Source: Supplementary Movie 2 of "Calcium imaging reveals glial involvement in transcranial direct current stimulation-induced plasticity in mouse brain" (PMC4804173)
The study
The authors made a transgenic mouse line, G7NG817, and use it to image calcium in the cortex through the intact skull, during sensory stimuli and during weak direct current applied through the skull.

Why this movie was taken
It is part of the basic description of the mouse line; no current is applied. A G7NG817 mouse under urethane (1.7 g/kg, 37 °C) has its tail pinched by hand with blunt tongs for several seconds; when the pinch starts in the clip is not stated. G-CaMP7 (calcium sensor, brighter when calcium rises) is in astrocytes and some cortical neurons, and their signals are mixed at this scale. Fluorescence stereo microscope view of both hemispheres. Left: greyscale image, probably raw fluorescence. Right: same field in pseudocolour, probably relative fluorescence change (blue low, red high); no colour bar. The printed clock runs from 0.01 to 19.97 s; stated rate 100 Hz, though many frames are repeats. No scale bar; orientation not stated.

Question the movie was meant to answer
Does the cortical calcium signal change around a tail pinch, and if so when and where?

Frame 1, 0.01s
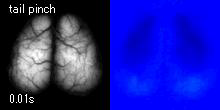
Both cerebral hemispheres are seen from above through the intact skull, with G-CaMP7 in astrocytes and some cortical neurons reporting their pooled calcium. The narrower end is probably frontal. Pial vessels and the midline, where the sagittal sinus runs, stay dark because blood carries no sensor and haemoglobin absorbs light. Resting brightness varies across the cortex, but it also depends on sensor expression, bone and optics, so it cannot be read as activity.

A tail pinch should excite nociceptors whose signals ascend through the spinal cord to the thalamus and somatosensory cortex, and also to brainstem arousal nuclei. In other work, neurons respond within fractions of a second, while astrocytes respond over seconds, largely when noradrenaline from the locus coeruleus acts on α1 receptors and releases calcium from internal stores. The movie can therefore test whether the response is confined to the tail area or spreads across the cortex, and with what delay.

For now the cortex is near the low end of the change map. Calcium is slightly higher in a posterior patch of each hemisphere and slightly lower frontolaterally. This weak, roughly symmetrical pattern probably reflects ongoing activity under urethane, though blood-volume changes could contribute. Nothing yet can be attributed to the pinch, whose onset is unknown.

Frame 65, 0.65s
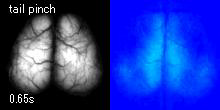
Calcium rises along the medial cortex of both hemispheres within about half a second, too fast for a typical noradrenaline-driven astrocyte response, so neurons probably dominate. The rise begins by 0.13 s as two small mirror-image foci beside the midline, plausibly near the hindlimb, trunk and tail somatosensory areas. By 0.33 s it fills a band running forward and backward, probably including cingulate/medial motor and retrosplenial cortex, while weaker lateral posterior patches strengthen. Most of the gain is reached by 0.45 s; growth then slows, with some forward extension. The early frontolateral dip disappears, and raw fluorescence also brightens medially.

A midline tail could drive both hemispheres, with activity then passing through corticocortical and callosal connections. However, under urethane, spontaneous slow-wave up states also sweep medial cortex symmetrically, and the pinch onset is unknown, so this modest rise cannot yet be assigned to it. Blood-volume changes usually lag by a second or so, making them an unlikely main cause.

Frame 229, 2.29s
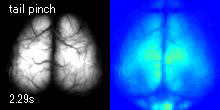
Cortical calcium creeps upward after the fast medial onset instead of falling back, and the signal spreads laterally and frontally until it covers most of both hemispheres by 2.29 s. It is strongest in the paired medial foci, plausibly hindlimb, trunk and tail cortex, with the retrosplenial edge close behind. Posterolateral cortex, probably visual, lags.

This persistence matters. In a separate unpinched recording under urethane, from what appears to be the same brain, bilateral medial events of similar shape arise spontaneously but end within about a second. The onset here could have been such an event, but a rise still growing after two seconds points to added, sustained drive, perhaps ascending arousal. The slower pace would allow astrocytes to begin contributing through noradrenaline, although neurons are not excluded.

Tissue behind the cortex, probably cerebellum or colliculi, changes fastest in this interval, climbing steeply from about 1.3 s while the cortex only creeps. This fits an early subcortical or cerebellar response; Bergmann glia are possible contributors if the cerebellum is involved. Because that region is almost black in the raw image, slight pinch-evoked movement could exaggerate its relative change.

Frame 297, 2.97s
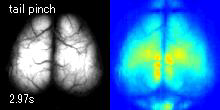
Cortical calcium rises about twice as fast as before, steepening from about 2.3 s without a pause. The cortex mainly amplifies the existing pattern in place, with no clear travelling front. The strongest gains are along the retrosplenial edge and in the paired medial foci. A band also extends laterally from these foci, probably into forelimb and barrel somatosensory cortex, so the response now exceeds a tail representation. Posterolateral, probably visual, cortex rises less.

This matched growth in both hemispheres fits shared ascending or arousal drive acting on regions that respond unequally. Neurons could sustain it, with astrocytes increasingly adding to it as noradrenaline acts, but the mixed signal cannot separate them. Raw fluorescence at the unsaturated cortical edges is now over a third above its start, well beyond the roughly tenth seen during spontaneous activity in an unpinched recording of the same brain, so a spontaneous up state is an unlikely explanation. Vessels stay in place, so gross movement is also unlikely.

Tissue behind the cortex reaches its peak near 2.8 s and starts to turn down just as the cortex steepens, while tissue in front, probably olfactory bulb, begins to rise. The brain's surface is therefore not following one uniform signal.

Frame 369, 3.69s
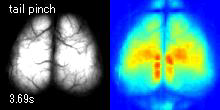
The cortex keeps raising its calcium steadily in both hemispheres. The retrosplenial edge and paired medial foci remain strongest, but the lateral band, probably forelimb and barrel somatosensory cortex, now gains more and is nearing them. A separate frontal patch, probably secondary motor cortex, also emerges in each hemisphere. Posterolateral, probably visual, cortex rises too but stays lower.

Recruitment of sensory and motor areas well beyond any tail representation fits widespread arousal drive, with regional differences set by input strength or sensor-cell responsiveness. A rise sustained over seconds is increasingly compatible with noradrenaline-driven astrocytes joining in; its smoothness suggests slow summation rather than a series of neuronal up states, though sustained neuronal firing could also look smooth.

Tissue behind the cortex now declines while the cortex climbs, and tissue in front, probably olfactory bulb, keeps rising. These opposite courses argue against a uniform illumination change and against a single brain-wide signal. Central raw fluorescence is saturated on display, so the change map carries most of the evidence there.

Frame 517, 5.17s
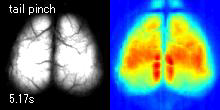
The cortex keeps building calcium in both hemispheres, smoothly but at a gradually slowing rate. The lateral end of the somatosensory band, probably barrel cortex, gains enough to come close to the medial foci, so tail input alone is an unlikely explanation. Frontal, probably secondary motor, cortex also strengthens strongly, and posterolateral, probably visual, cortex now rises clearly but remains weakest. The retrosplenial edge still leads.

This continued growth in established areas fits sustained neuromodulatory drive, probably including noradrenaline, with astrocytes plausibly supplying much of the slow climb. Anaesthesia is a caution, because it can weaken large noradrenaline-driven astrocyte surges (PMC6751370), so continuing neuronal activity must stay in the running. Increased blood volume would usually absorb light and dim the sensor, so it does not readily explain this rise.

Tissue behind the cortex has lost about two-thirds of its rise by 5.17 s, so its response was transient and is now uncoupled from the cortex. Tissue in front, probably olfactory bulb, has meanwhile climbed close to a plateau, so a response outside the cortex is still under way.

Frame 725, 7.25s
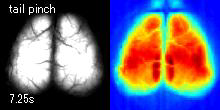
The cortex is now in a broad, sustained calcium climb that slows after about 6.5 s, and areas that lagged are catching up. Posterolateral, probably visual, cortex and the frontal, probably secondary motor, patches gain most, while the retrosplenial edge, already high, gains least. Lateral somatosensory cortex, probably barrel field, now rivals the medial foci, slightly more in one hemisphere.

Recruitment of areas with no obvious tail input favours diffuse neuromodulation over spreading somatosensory activity. G-CaMP7 decays too fast to explain seconds of growth by itself, so calcium is probably still being raised, plausibly in noradrenaline-driven astrocytes. In other work on awake mice, astrocyte calcium peaked about 7 s after a foot shock (PMC6981284), a similar pace. Sustained neuronal activation remains possible.

A brief event rides on this climb: near 6.85 s frontolateral cortex, perhaps forelimb and orofacial sensorimotor areas, brightens in both hemispheres for about half a second. The same frontolateral patches brighten spontaneously in an unpinched recording of this brain, so neuronal slow-wave events probably continue beneath the slow signal.

Tissue behind the cortex settles near its starting level, and tissue in front, probably olfactory bulb, starts to decline, so the continuing climb is largely cortical.

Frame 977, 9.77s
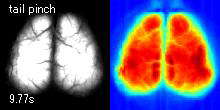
The cortex moves smoothly from a climb to a high plateau, and its activity becomes more even across areas. The retrosplenial edge peaks at about 7.3-8.2 s and then weakens slightly, and the paired medial foci level off near 9 s. Lateral somatosensory cortex, probably barrel field, overtakes them, while posterolateral, probably visual, cortex and the frontal, probably secondary motor, patches keep gaining.

The cortex therefore crests in the same order in which it was recruited, medial first. This could reflect two components, an early medial drive that is losing input and a slower, diffuse one still building, or one drive acting on regions with different delays. The slow component fits noradrenaline-driven astrocytes, but this split remains a guess. Whether the pinch has ended is unknown.

Frontolateral cortex brightens briefly in both hemispheres near 8.45 s, more weakly than before, again resembling a spontaneous neuronal event riding on the plateau.

Tissue in front, probably olfactory bulb, declines, and tissue behind stays low, so the late rise remains cortical rather than an illumination change.

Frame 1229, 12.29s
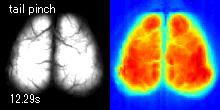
The cortex reaches its overall peak near 10 s and then starts lowering its calcium gradually, with the retrosplenial edge and paired medial foci falling most. These are the areas that responded earliest. The frontal, probably secondary motor, patches and lateral somatosensory cortex, probably barrel field, slip only slightly, so lateral cortex is now clearly highest. Posterolateral, probably visual, cortex, the last to be recruited, still gains until about 11-12 s.

In the medial areas, cells are probably now clearing calcium into internal stores and across the plasma membrane faster than it is supplied, as ascending or noradrenergic drive wanes. A peak at this delay is compatible with astrocytes: in other work on mice, their calcium peaked about 11 s after the start of noradrenergic-axon stimulation (PMC6981284). Slowly declining neuronal activity would look similar. Delayed blood-volume increase could also dim the sensor, although no vessel visibly widens. The fall may follow release of the pinch, but its timing remains unknown.

Small bilateral frontolateral brightenings near 9.9 and 11.9 s suggest that brief neuronal events continue.

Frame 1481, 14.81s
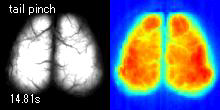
The cortex keeps lowering its calcium at a steady, slow rate, but a brief event stands out in one place. Frontolateral cortex, perhaps forelimb and orofacial sensorimotor areas, brightens in both hemispheres from about 12.3 s, peaks near 12.6 s and fades by about 12.9 s, while medial cortex shows no matching rise. An event this short, local and bilateral is probably neuronal, since astrocyte calcium usually changes over seconds. The same paired patches brighten spontaneously in an unpinched urethane recording of this brain, so this is probably a slow-wave up state that persists beneath the slow response, not a response to the pinch.

The paired medial foci and retrosplenial edge no longer stand out from neighbouring cortex, whereas lateral somatosensory cortex, probably barrel field, and adjoining posterolateral cortex stay highest, more so in one hemisphere. The areas that led the response are thus losing calcium most, supporting an early medial component that fades while a later one persists. Lingering astrocyte calcium could explain that persistence, but so could continued neuronal input. The cortex is still far above its starting level.

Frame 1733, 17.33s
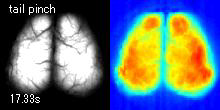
The cortex keeps clearing calcium, slowly and steadily until about 16.5 s, then somewhat faster by 17.33 s. Two faint upswings ride on the decline: frontolateral cortex brightens in both hemispheres near 15.1 s, and a weaker change near 16.9 s also involves medial cortex. Both are smaller than the event near 12.6 s, and they probably reflect continuing neuronal slow-wave activity under urethane, although such small changes need caution.

Medial and central cortex, including probable hindlimb and trunk areas, fall well below the lateral somatosensory band, probably barrel field. The frontal, probably secondary motor, patches decline less than the cortex just behind them. The lateral band stays somewhat higher in one hemisphere, but both sides lose calcium at about the same rate. A fixed difference like this is better explained by unequal sensor expression or optics than by unequal clearance, so the recovery itself is close to symmetrical. That symmetry fits a shared drive that is waning in both hemispheres. Recovery remains incomplete.

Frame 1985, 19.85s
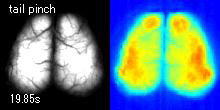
The cortex continues to recover, and its fall is not uniform in time: calcium drops two to three times faster between about 17.3 and 18.5 s than earlier, then slows again. This faster fall involves both hemispheres, medial and lateral. It may mark the loss of a remaining neuronal input, but a delayed increase in blood volume absorbing light could add to it. Just before the steepest part, frontolateral cortex brightens in both hemispheres near 17.6 s for about half a second while medial cortex keeps falling, again resembling a spontaneous up state.

Medial cortex, including the early foci and retrosplenial edge, is now among the lowest areas, while lateral somatosensory cortex, probably barrel field, stays highest. Low signal also follows medial vessel branches and the vessel-rich strip behind the frontal patches, so blood may contribute to the apparent loss there.

Near the end of the clip the cortex remains well above its starting level. The slow, uneven recovery fits waning arousal drive with astrocytes clearing calcium, though the pooled signal cannot prove the source. Without the pinch time, the latency of the response cannot be established.

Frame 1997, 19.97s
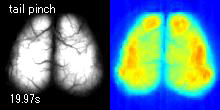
The cortex shows no real change in calcium over this last 0.12 s. The signal in both hemispheres dips, partly recovers and dips again within 40 ms steps, while the regional order holds: lateral somatosensory, probably barrel, cortex and the frontal, probably secondary motor, patches stay above medial cortex.

G-CaMP7 usually takes hundreds of milliseconds to decay, so cells are unlikely to be raising and clearing calcium this fast across the whole cortex. The same flicker, about one per cent of brightness and repeating roughly every 0.1 s at this sampling, runs nearly in step over both hemispheres. A similar flicker is present in an unpinched recording of this brain, so it is not part of the response. Absorption changing with each heartbeat is a plausible source, and lamp or camera fluctuation is not excluded.

The slow build-up and incomplete recovery far exceed this flicker. Raw fluorescence at the unsaturated cortical edges is still roughly two-thirds above its starting level at the end, so cells have cleared only part of the added calcium, or are still being driven.

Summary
In G7NG817 cortex, G-CaMP7 reports the pooled calcium of astrocytes and some neurons. A tail pinch should excite ascending somatosensory and brainstem arousal pathways; a paw pinch, for example, excites locus coeruleus neurons in rats under urethane (PMC4805600). Here, calcium starts low and rises by 0.13–0.65 s beside the midline in both hemispheres, too fast for typical noradrenaline-driven astrocytes, so probably mainly in neurons. It then creeps up and outward until about 2.3 s, when the rise steepens. The retrosplenial edge and paired medial foci lead, followed by lateral somatosensory, frontal and finally posterolateral cortex. The cortex crests in the same broad order, from about 7–9 s medially to 11–12 s posterolaterally, with an overall peak near 10 s. Calcium then falls slowly, medial areas most, with a faster drop near 17.3–18.5 s. At 19.97 s it remains well above its start. Brief frontolateral events, clearest near 6.9, 12.6 and 17.6 s, ride on this slow course and are probably neuronal. The slow course fits diffuse arousal with astrocytes contributing: noradrenergic-axon stimulation and foot shock raise astrocyte calcium to a peak in about 11 and 7 s in awake or unanaesthetised mice (PMC6981284). Anaesthesia can weaken such surges (PMC6751370), and sustained neuronal activity could look similar. Area names are inferred from position.

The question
Largely yes for whether and where, only partly for when. The cortical calcium signal clearly changes: it is low at 0.01 s, rises medially by 0.65 s, involves both hemispheres by 2.29–2.97 s, peaks near 10 s and has recovered only partly at 19.97 s. The response is bilateral and reaches well beyond a tail representation. Raw fluorescence at the unsaturated cortical edges nearly doubles. In an unpinched urethane recording from what appears to be the same brain, the same tissue varies by only about a tenth, in events lasting about a second or less, so the slow response is unlikely to be spontaneous. The first medial rise, however, resembles those spontaneous events in size and shape. Pinch onset and release are not shown, so latency cannot be measured, and this is one trial. The mixed signal does not separate astrocytes from neurons, and blood absorption may alter the relative change, especially late.

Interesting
1. Medial cortex leads at 2.97 s but is among the lowest areas by 19.97 s, while lateral cortex persists. This could mean an early neuronal drive plus a slower astrocytic one, or blood-volume increase dimming medial cortex. The authors' other movies hint at the source: cortex-wide surges during direct current appear in an awake mouse but not in one lacking the astrocyte calcium-release receptor IP3R2, although that is a different stimulus. The reversal is clear; its cause is uncertain. Test with pinches in IP3R2-deficient mice, cell-type-specific sensors, α1 blockade and haemoglobin-corrected imaging.

2. The brain surface peaks in sequence: tissue behind the cortex, probably cerebellum or colliculi, near 2.8 s; tissue in front, probably olfactory bulb, near 5.4 s; and the cortex near 10 s. Regions may receive inputs of different duration, or their sensor-bearing cells may differ, although movement could exaggerate change in dim tissue. The order is clear; its cause is not. Test with repeated timed pinches, motion tracking and local recordings.

3. Frontolateral cortex keeps producing brief, bilateral events of about half a second during the climb, peak and decline. The same patches are active spontaneously without a pinch, so local slow-wave activity probably survives beneath the slow calcium rise. Confidence is moderate; test with field-potential recording during the pinch.

